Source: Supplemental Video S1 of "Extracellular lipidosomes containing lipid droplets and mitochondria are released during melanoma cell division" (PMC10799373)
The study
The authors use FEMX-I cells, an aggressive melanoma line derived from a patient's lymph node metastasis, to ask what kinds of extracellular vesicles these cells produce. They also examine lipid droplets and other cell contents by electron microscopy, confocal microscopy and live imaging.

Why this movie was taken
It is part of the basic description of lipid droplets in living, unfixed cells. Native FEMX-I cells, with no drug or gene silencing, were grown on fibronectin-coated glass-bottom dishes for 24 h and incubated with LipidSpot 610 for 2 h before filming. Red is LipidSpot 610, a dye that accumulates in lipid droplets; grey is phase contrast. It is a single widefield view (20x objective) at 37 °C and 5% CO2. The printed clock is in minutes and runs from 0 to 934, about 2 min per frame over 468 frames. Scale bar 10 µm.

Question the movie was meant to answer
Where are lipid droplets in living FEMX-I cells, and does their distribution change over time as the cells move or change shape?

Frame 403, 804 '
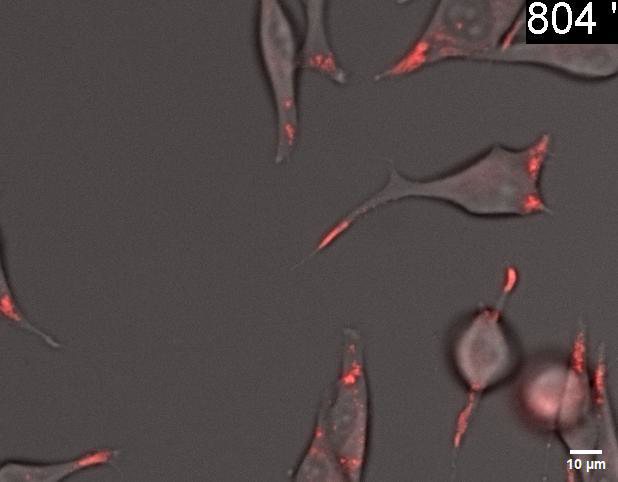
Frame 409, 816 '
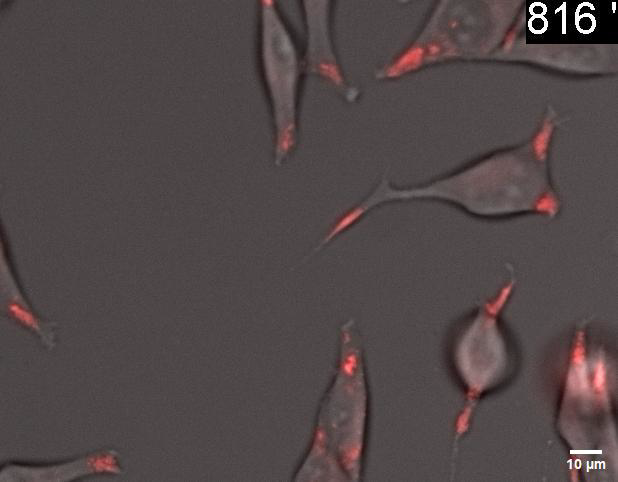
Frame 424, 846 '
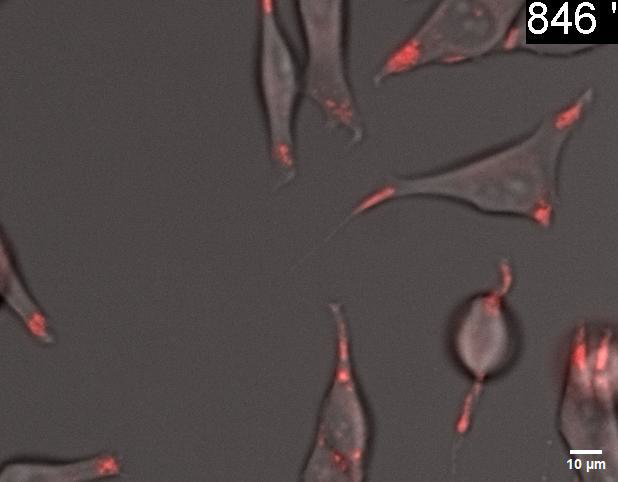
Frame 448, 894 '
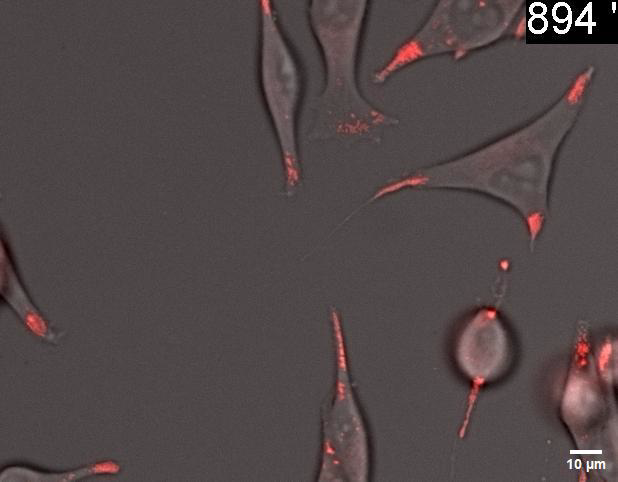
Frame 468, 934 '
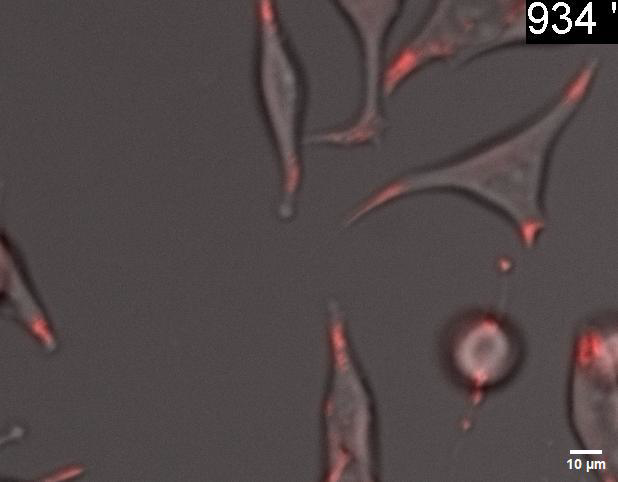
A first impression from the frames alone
Droplet-loaded bulb and beads stranded on thinning fibres as a cell rounds. Seen: the cell becomes nearly spherical while its upper store ends as a compact labelled bulb on a very thin thread, staying in place within about 1 µm for about 40 min (894-934'). The lower process breaks into labelled beads that merge and separate again. Established: membrane tubes under tension can pearl, and cells entering mitosis round up on retraction fibres. Inference: rounding may leave part of the lipid store outside the cell body, giving a route to large lipid-droplet-containing vesicles, which bears on the study's interest in extracellular vesicles. Shedding is not seen and the film ends too early.

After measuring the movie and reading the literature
Rounding melanoma cell leaves fat-filled bulb behind
As one melanoma cell rounded up, it held most of its fat-droplet store near its body but left a small fat-filled bulb on a hair-thin thread, a shape that the source paper already shows as the stage before a vesicle is released, although this bulb was not seen to come off.

First the limits: this is one cell, no bulb is seen to be released (0 of 2 upper bulbs: one withdrawn, one still out at the end), and neither mitosis nor continuity of the thread can be tested in this film.

FEMX-I melanoma cells keep lipid droplets at the tips of their long processes. At the end of Video S1 one cell rounds, its body axis ratio falling from 1.67 to 1.15 over about 160 min. The observation holds. Its upper store ends as a compact labelled bulb that stays within 0.54 µm of its mean position at 894-934', while the gap to the body grows to about 19 µm, spanned by a faint thread. The lower process is continuous until frame 448, splits into two beads, joins at 460 and splits again in the last, blurred frames. Stage shifts are 1 px or less and no frames repeat.

Two details soften the inference of shedding. An earlier, larger bulb on the same process (798-810') was drawn back within minutes and the tip refilled. And as the final bulb formed, a labelled packet ran along the thread to the body while the bulb region lost about 35% of its signal, against 6% in one reference cell. The bulb left out holds roughly a fifth of the upper label. A second, partly hidden rounding cell in the same film shows no clear labelled bulb.

The best explanation is incomplete retraction of a droplet-filled extremity, the central claim of the source paper, which calls the released bodies extracellular lipidosomes. In Video S5 one cell goes through the full sequence: a beaded process condenses to one bulb, the thread disappears at about an hour, and the bulb remains while the cell divides. Fig. 3 shows droplet-packed blobs on thin bridges to rounded cells. Video S3 shows the alternative, near-complete resorption. A later review, PMC11776279, restates the model and suggests persistent integrin adhesions as the anchor.

Untested: that this bulb would detach, that the cell is in mitosis (rounding is slower than in the one cell each of S3 and S5 and partly reverses, so stress is possible), and what causes the beads. Beads also form without droplet label in a CD133-deficient cell (Fig. 10D), so droplets are not required for them.

The first reader's route to large droplet-containing vesicles is thus the paper's own headline, and this clip does not demonstrate it. What I did not find in the passages read is only the bead splitting and merging and the withdrawn bulb, a small kinetic detail in one cell. The images of Fig. S3A, also taken from this movie, could not be displayed. Filming many rounding cells with chromatin and membrane markers would test it.

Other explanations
1. Temporary stranding, later resorbed: about 50% as the fate of this bulb. For: the frame 400-412 bulb returned; S3 resorbs nearly all label. Against: this bulb stays put for 40 min while the gap widens to about 19 µm.
2. Non-mitotic rounding (stress, phototoxicity, detachment, early death): about 35%. For: about 160 min with partial reversal, against about 25-50 min in S5 and under about 70 min in S3 (1 cell each); no chromosomes visible. Against: smooth body, no blebbing.
3. Dye in membrane rather than droplets: under 10%. For: this bulb has no independent droplet marker. Against: puncta resolve in sharp frames and the thread is almost unlabelled; the paper shows adipophilin, BODIPY and SEM droplets in such ends.
4. Beading driven by membrane tension (about 50%) or by droplets jamming in the process (about 20%); neither tested. Against jamming as a requirement: beads on threads of a rounding CD133-deficient cell carry no droplet label (Fig. 10D).
5. Focus or stage artefact: under 3% for the bulb; more possible for the last split at frames 466-468.

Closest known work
PMC10799373 (source, opened): same cells, dye and geometry, with release shown in another cell. Left as new: only the bead split and merge and the withdrawn, re-formed bulb, in 1 cell.
PMC11776279 (prominosome review, passages opened): restates incomplete retraction at mitotic rounding and release of 2-6 µm droplet-containing vesicles, and proposes persistent integrin adhesions as part of the cause.
PMC4490561 (abstract only, not opened): beads-on-a-string protrusions shedding bodies from apoptotic monocytes; similar shape, different cell state.
PMC7018976 (abstract only, not opened): theory of beaded membrane nanotubes; no droplets or mitosis.
PMC9950420 (abstract only, not opened): swellings on retraction fibres becoming migrasomes, modulated by membrane tension; the source authors say that they saw no migrasomes in these cells.

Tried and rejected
Stage drift as the reason the bulb looks still: rejected, shifts of 1 px or less while the body receded. Bleaching as the sole reason that the bulb dims in frames 436-448: unlikely (35% against 6% in one reference cell), but later dimming cannot be separated from defocus and bleaching. A second rounding cell in this film as a repeat: did not support the claim. Video S5 areas discarded because the scale bar was misread (a check failed). No claim of mitotic entry, as no chromosomes are visible.

